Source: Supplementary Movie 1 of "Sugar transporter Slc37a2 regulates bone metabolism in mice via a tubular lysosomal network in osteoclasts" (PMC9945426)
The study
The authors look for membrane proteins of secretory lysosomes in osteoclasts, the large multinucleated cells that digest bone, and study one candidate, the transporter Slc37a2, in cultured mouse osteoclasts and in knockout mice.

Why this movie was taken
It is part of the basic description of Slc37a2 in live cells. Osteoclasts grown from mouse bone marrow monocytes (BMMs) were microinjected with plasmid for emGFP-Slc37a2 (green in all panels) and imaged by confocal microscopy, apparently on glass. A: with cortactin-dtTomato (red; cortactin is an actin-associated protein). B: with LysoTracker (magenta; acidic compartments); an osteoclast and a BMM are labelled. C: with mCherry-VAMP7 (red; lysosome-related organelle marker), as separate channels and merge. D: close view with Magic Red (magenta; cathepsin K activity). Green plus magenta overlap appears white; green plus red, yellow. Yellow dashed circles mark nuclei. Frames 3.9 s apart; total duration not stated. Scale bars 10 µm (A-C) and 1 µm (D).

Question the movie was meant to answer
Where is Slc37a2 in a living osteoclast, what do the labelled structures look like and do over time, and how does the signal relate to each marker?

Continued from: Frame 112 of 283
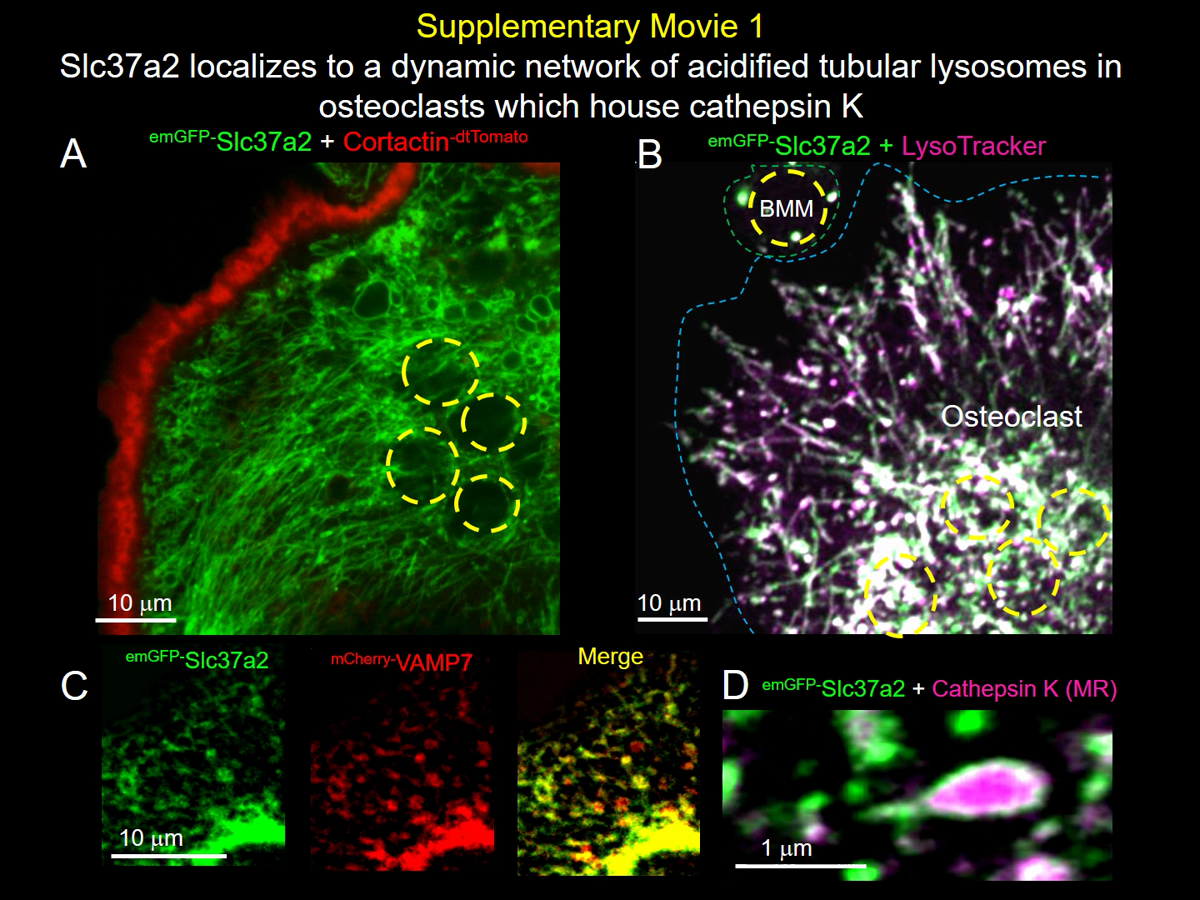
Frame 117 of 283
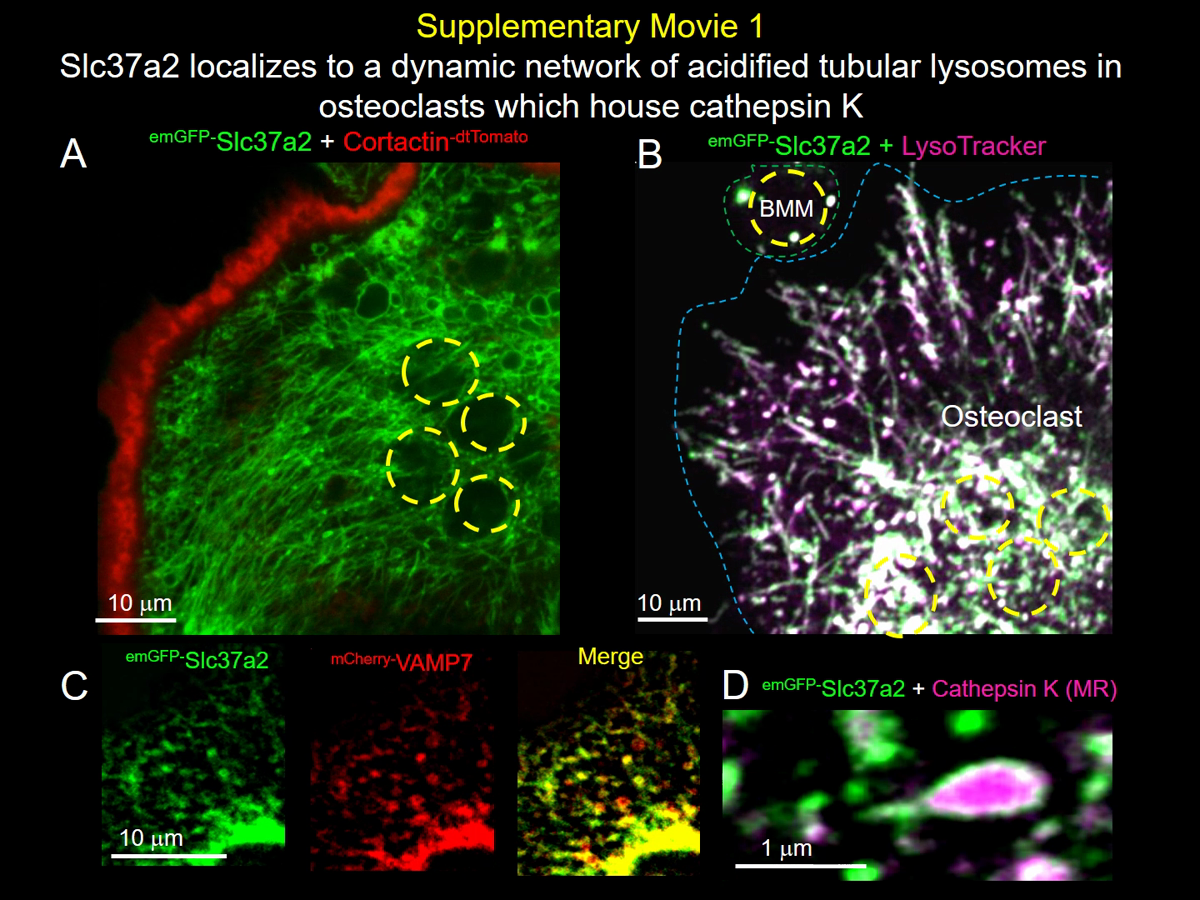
The osteoclast keeps reshaping its acidic tubules while their overall radial order holds. In the LysoTracker-labelled cell, still on its second pass, a bundle near the edge opens into straighter, nearly parallel strands, and further in a thin tubule becomes traceable down to the perinuclear cluster. Sliding of membrane along existing tracks, probably microtubules, would explain both, though the tubule could also have come into focus. Such a tubule could carry lysosomal membrane and cargo between the centre and the edge, but transfer is not visible. The peripheral clump of acidic bodies with little Slc37a2 draws together into a compact, elongated patch.

Round VAMP7-rich bodies stay visible at nearly the same places while the fine strands shared with Slc37a2 change around them. This fits two coexisting populations, one nearly stationary and one mobile, better than conversion between them. The cortactin belt barely moves, its inner edge shifting outward slightly. The cathepsin K-containing lysosome is a held image.

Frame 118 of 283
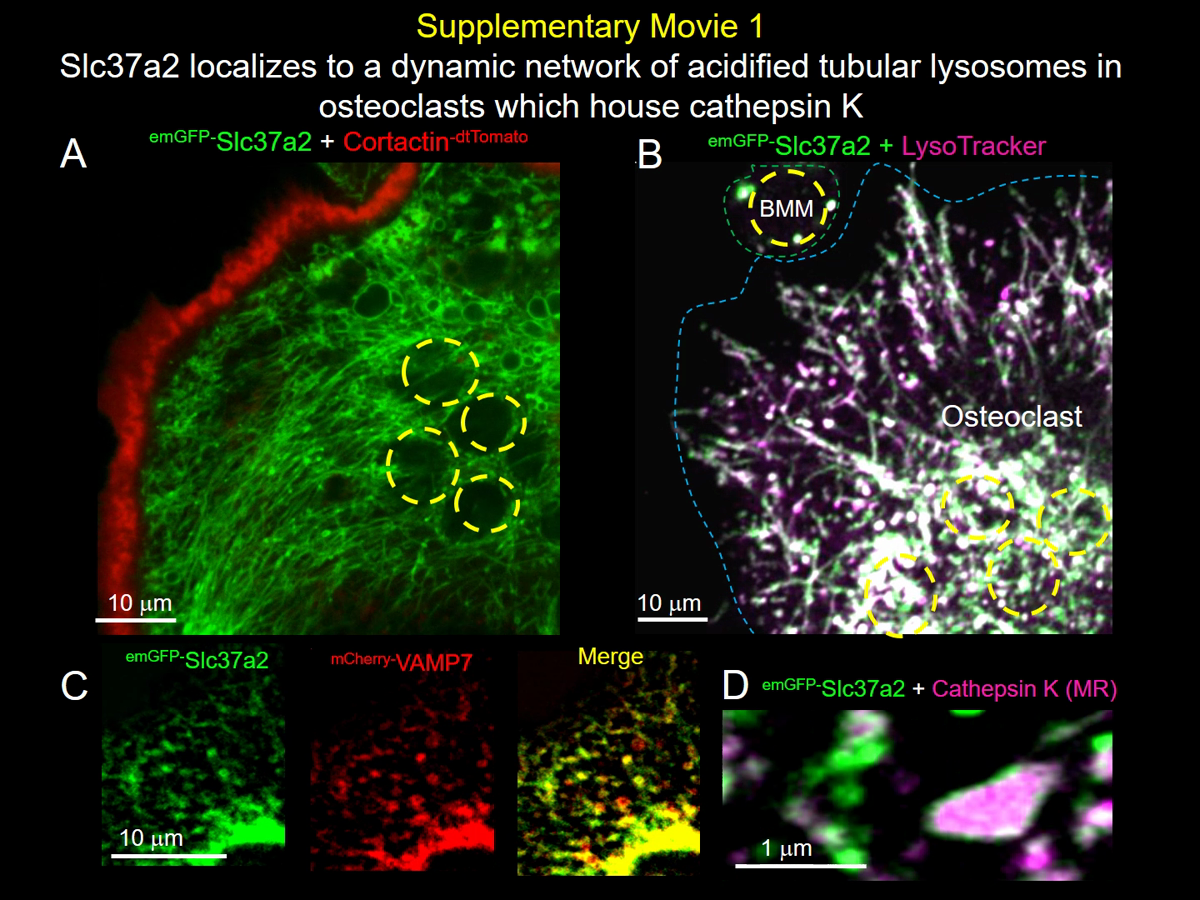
The cathepsin K-containing lysosome loses its remaining stub and becomes a broader, wedge-shaped body, now tapering at the opposite end. Probably the last of the tubule was drawn in or pinched off while a pull, perhaps from a motor, deformed the other side. A thin Slc37a2-positive strand now lies beyond the new tip, but a clear gap separates them, so it may be a neighbour's tubule. This is a replay of the early passage from tubule to round body, but it shows that passage step by step.

Magic Red product still fills the body, arguing against emptying. Slc37a2 signal now overlaps the product more evenly and its rim is less distinct, as expected if the focal plane grazes the upper or lower membrane; it need not mean the transporter has entered the lumen. Neighbouring Slc37a2 bodies also rearrange in this single step, so focus may explain part of the shape change.

In the replayed LysoTracker view, an acidic strand leading into the perinuclear cluster becomes more continuous, while the wider network holds. The cortactin belt's edge moves only slightly outward.

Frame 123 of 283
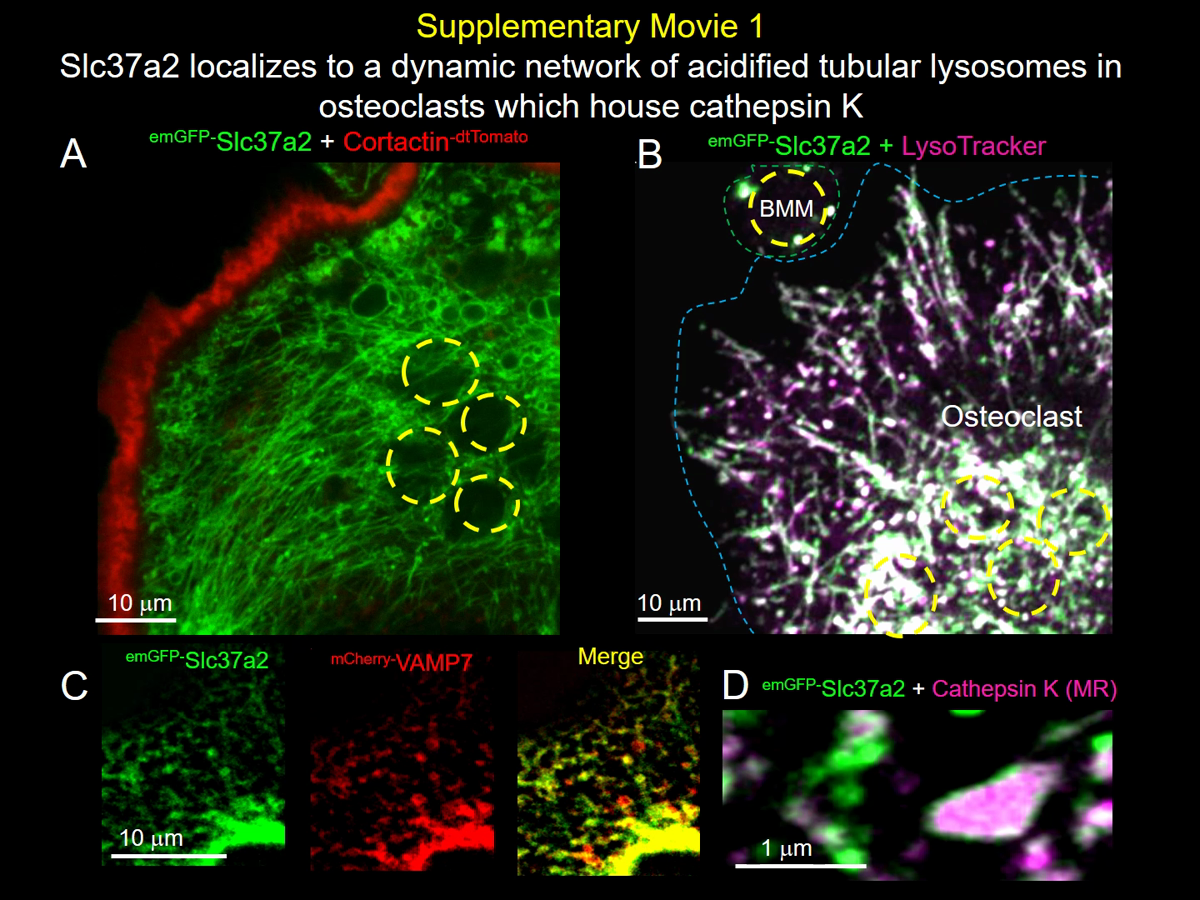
The osteoclast keeps reshaping fine lysosomal tubules on a stable framework. In the LysoTracker-labelled cell, still replaying its sequence, the bundle near the edge resolves into more separate, roughly parallel strands, while the thick strand running into the perinuclear cluster looks less continuous. Tubules sliding along shared tracks, probably microtubules, and splitting or rejoining would produce both changes, although focus could contribute. The strands remain acidic. The compact patch of acidic material with little Slc37a2 becomes smaller and fainter, so it probably dispersed or left the focal plane; dimming alone does not show loss of acidity.

In the VAMP7-labelled cell, fine strands that largely follow Slc37a2 form a new linked pattern, while the same VAMP7-rich round bodies remain in place. The tubules are therefore the mobile part of this membrane system, and nothing here suggests one form maturing into the other.

The BMM still has only spots. The cortactin belt holds its position, and the cathepsin K-containing lysosome is a held image.

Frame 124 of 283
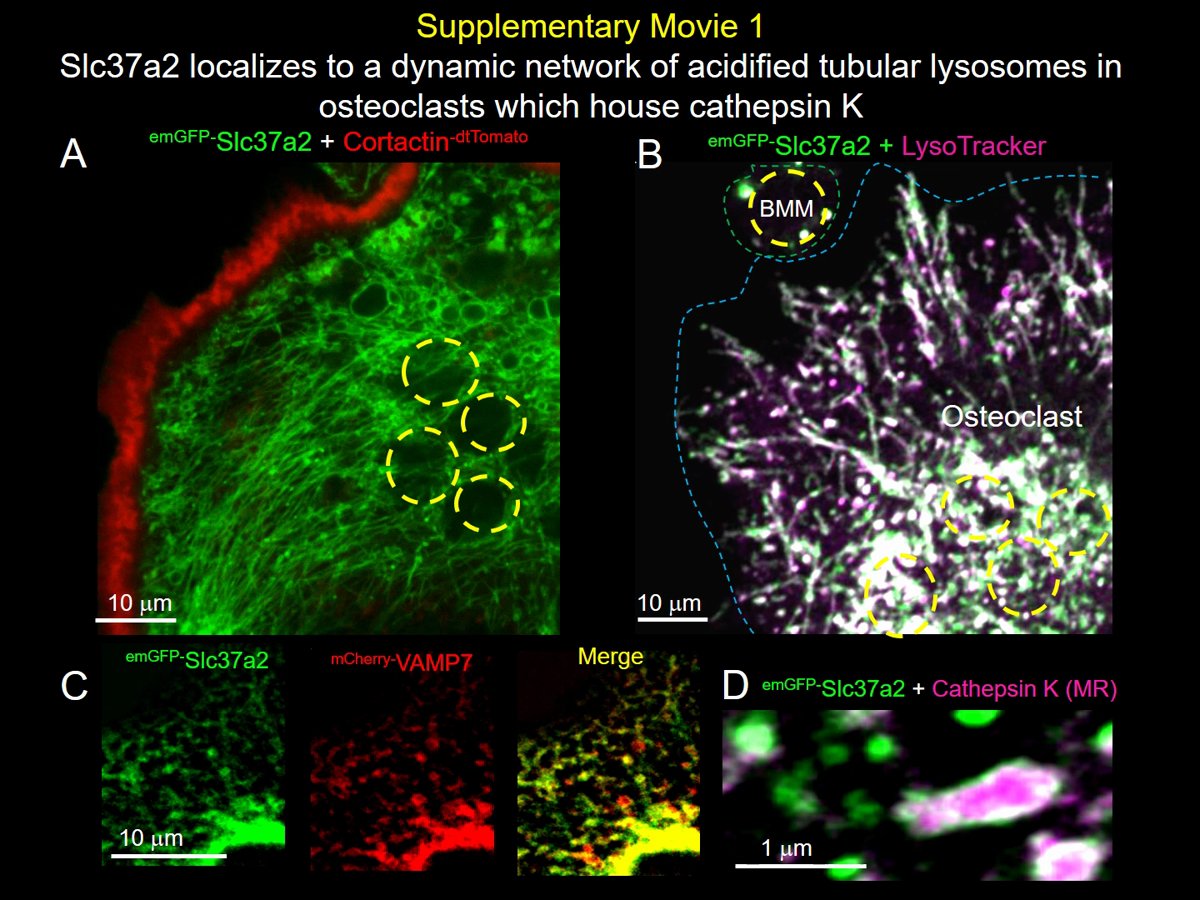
The cathepsin K-containing lysosome lengthens and narrows, losing its wedge-shaped tip while drawing out a pale, lobed extension from the opposite end. A pull that switches ends, perhaps from motors engaging different tracks, could do this, as could rotation through the focal plane. Magic Red product is concentrated in the wider part, while the extension carries relatively more Slc37a2, as expected where the lumen is narrow and membrane dominates. The Slc37a2 rim is distinct again, which supports a focus effect behind its earlier blurring. The lumen has clearly not emptied. Nearby, a connected Slc37a2 cluster is replaced by separate small bodies with little product; fission is possible, but one step cannot establish it. A second, smaller body with Magic Red product inside Slc37a2 membrane now lies beside the first, so the arrangement is not peculiar to one lysosome. All of this belongs to the replayed pass.

In the LysoTracker view, also replayed, peripheral strands converge into a more branched bundle, and the thick strand entering the perinuclear cluster becomes more continuous, so its earlier break was probably transient or out of focus. The VAMP7 and cortactin views show no new image.

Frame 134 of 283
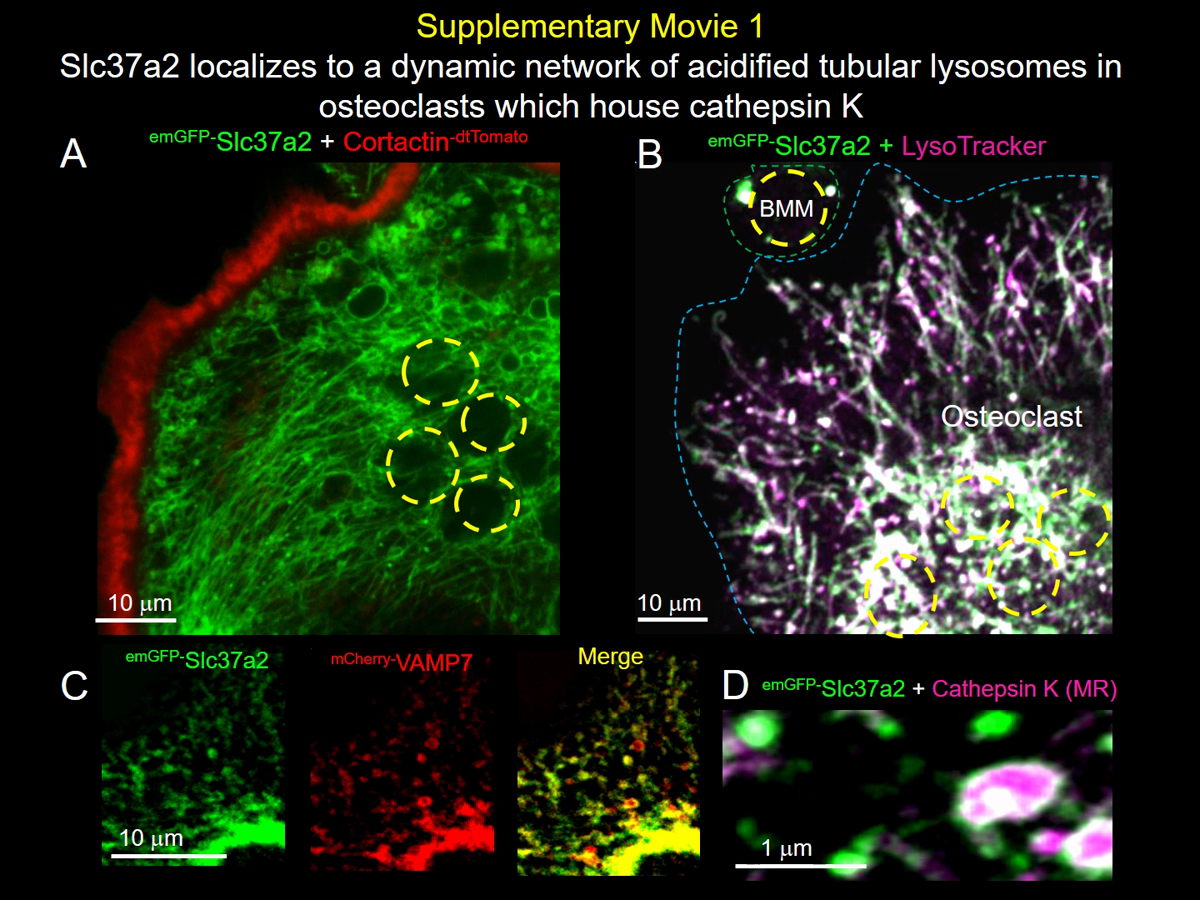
The cathepsin K-containing lysosome draws in its lobed extension and rounds up into a compact oval. Its Magic Red product stays inside a distinct Slc37a2-positive rim, with one spot at its base where the two signals overlap strongly, perhaps folded-in membrane or a docked neighbour. Relaxed tension would explain the rounding with cargo kept. The small Slc37a2 bodies beside it fade in the same single step, so a focus change may contribute, and this resembles the rounding near the start, so it is probably replayed.

In the LysoTracker-labelled osteoclast, the thick acidic strand into the perinuclear cluster holds while finer tubules shift around it. Then the whole network, and the BMM's spots, are replaced together. Such a coordinated switch most likely means this sequence has restarted, so the longer radial tubules and the curled one near the edge should not be read as sudden outward growth.

Round VAMP7 bodies poor in Slc37a2 persist among shared strands, and the cortactin belt stays in place while vacuole outlines near the nuclei rearrange.

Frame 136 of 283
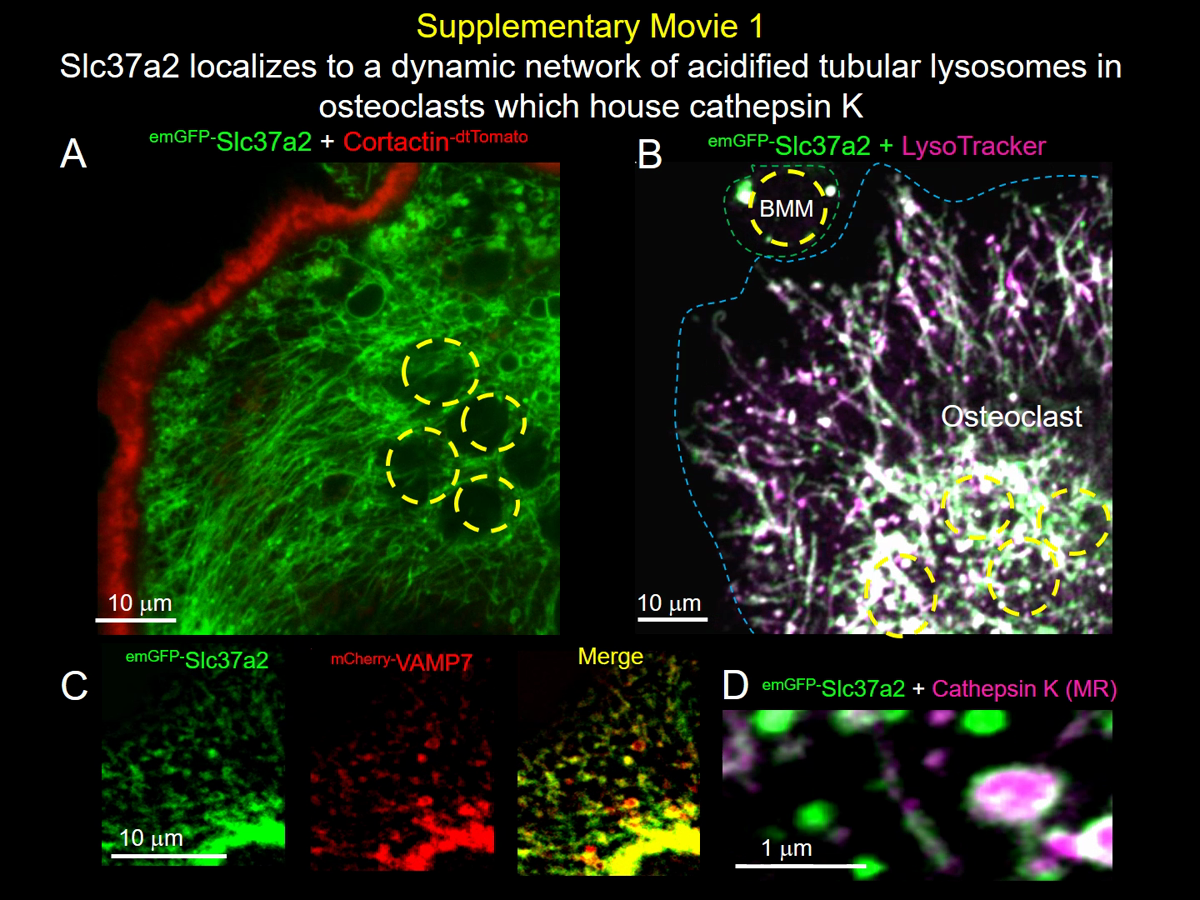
The cathepsin K-containing lysosome settles into a smoother, shorter oval with a nearly continuous Slc37a2 rim around its Magic Red product. The strong overlap spot at its base has largely merged into the general outline, so a folded-in membrane may have relaxed or a docked neighbour fused or left; refocusing would look similar. Beside it, a thin, beaded strand carrying weak Slc37a2 and Magic Red signals becomes visible, separated from the oval by a clear gap. It is probably another tubule with some cathepsin K product, not an outgrowth of this body. On the other side lies a second product-filled body with strong Slc37a2, so more than one lysosome here is active. Small spots with product but little Slc37a2 also appear, so cathepsin K activity is not confined to strongly Slc37a2-labelled membrane. This pass repeats the early rounding.

In the cortactin-labelled osteoclast, vacuoles near the nuclei change outline while the belt and tubule array hold. The largest Slc37a2-rimmed vacuole becomes a smooth oval with little change in area, as relaxation would give. Round VAMP7 bodies shift slightly, and the LysoTracker view is a held image.

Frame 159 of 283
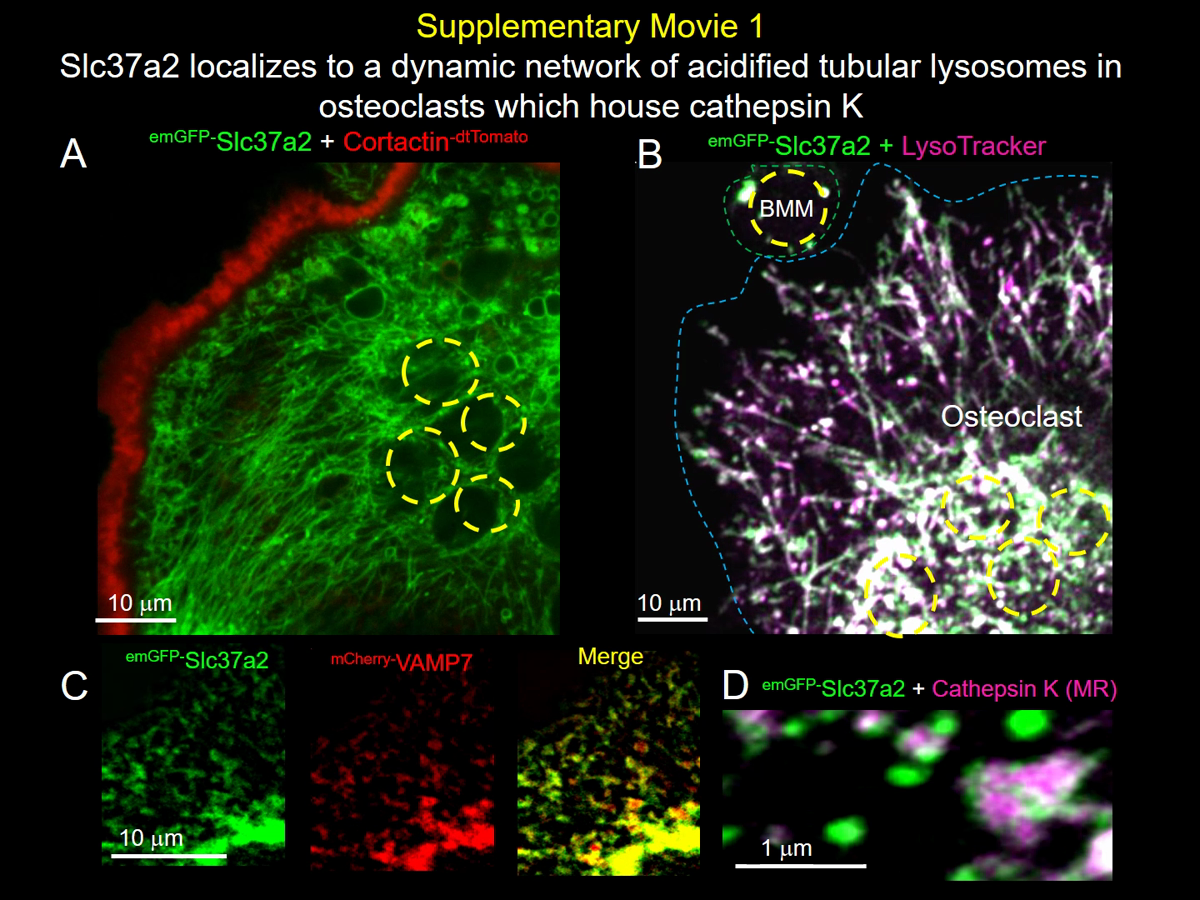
The cathepsin K-containing lysosome goes from a compact oval to an irregular, lobed body, first putting out a tapering extension and then broadening. Magic Red product spreads from one core into patches with Slc37a2-positive membrane between them, so the lumen is reshaped or joined to a neighbour's without visibly emptying. Tethering without fusion could look the same. This is a replay of the early sequence and adds no independent support for reversible shape change.

The LysoTracker-labelled osteoclast is on its third pass. Near-parallel peripheral tubules give way to a branched junction, from which an acidic strand runs toward the perinuclear cluster. Tubules sliding along crossing tracks, or fusing where they meet, would explain this; overlap alone does not prove a shared lumen.

In the cortactin-labelled cell, which is not repeating, the belt shifts further outward with most Slc37a2 tubules still behind it. The nuclei begin to lie off their marked outlines, displaced toward the belt, so the cell body is moving with its edge. Small Slc37a2-ringed vacuoles have become common at the far side of the large vacuole. VAMP7 signal fades generally, probably by bleaching, while round bodies and shared strands both persist. The BMM gains spots but no tubules.

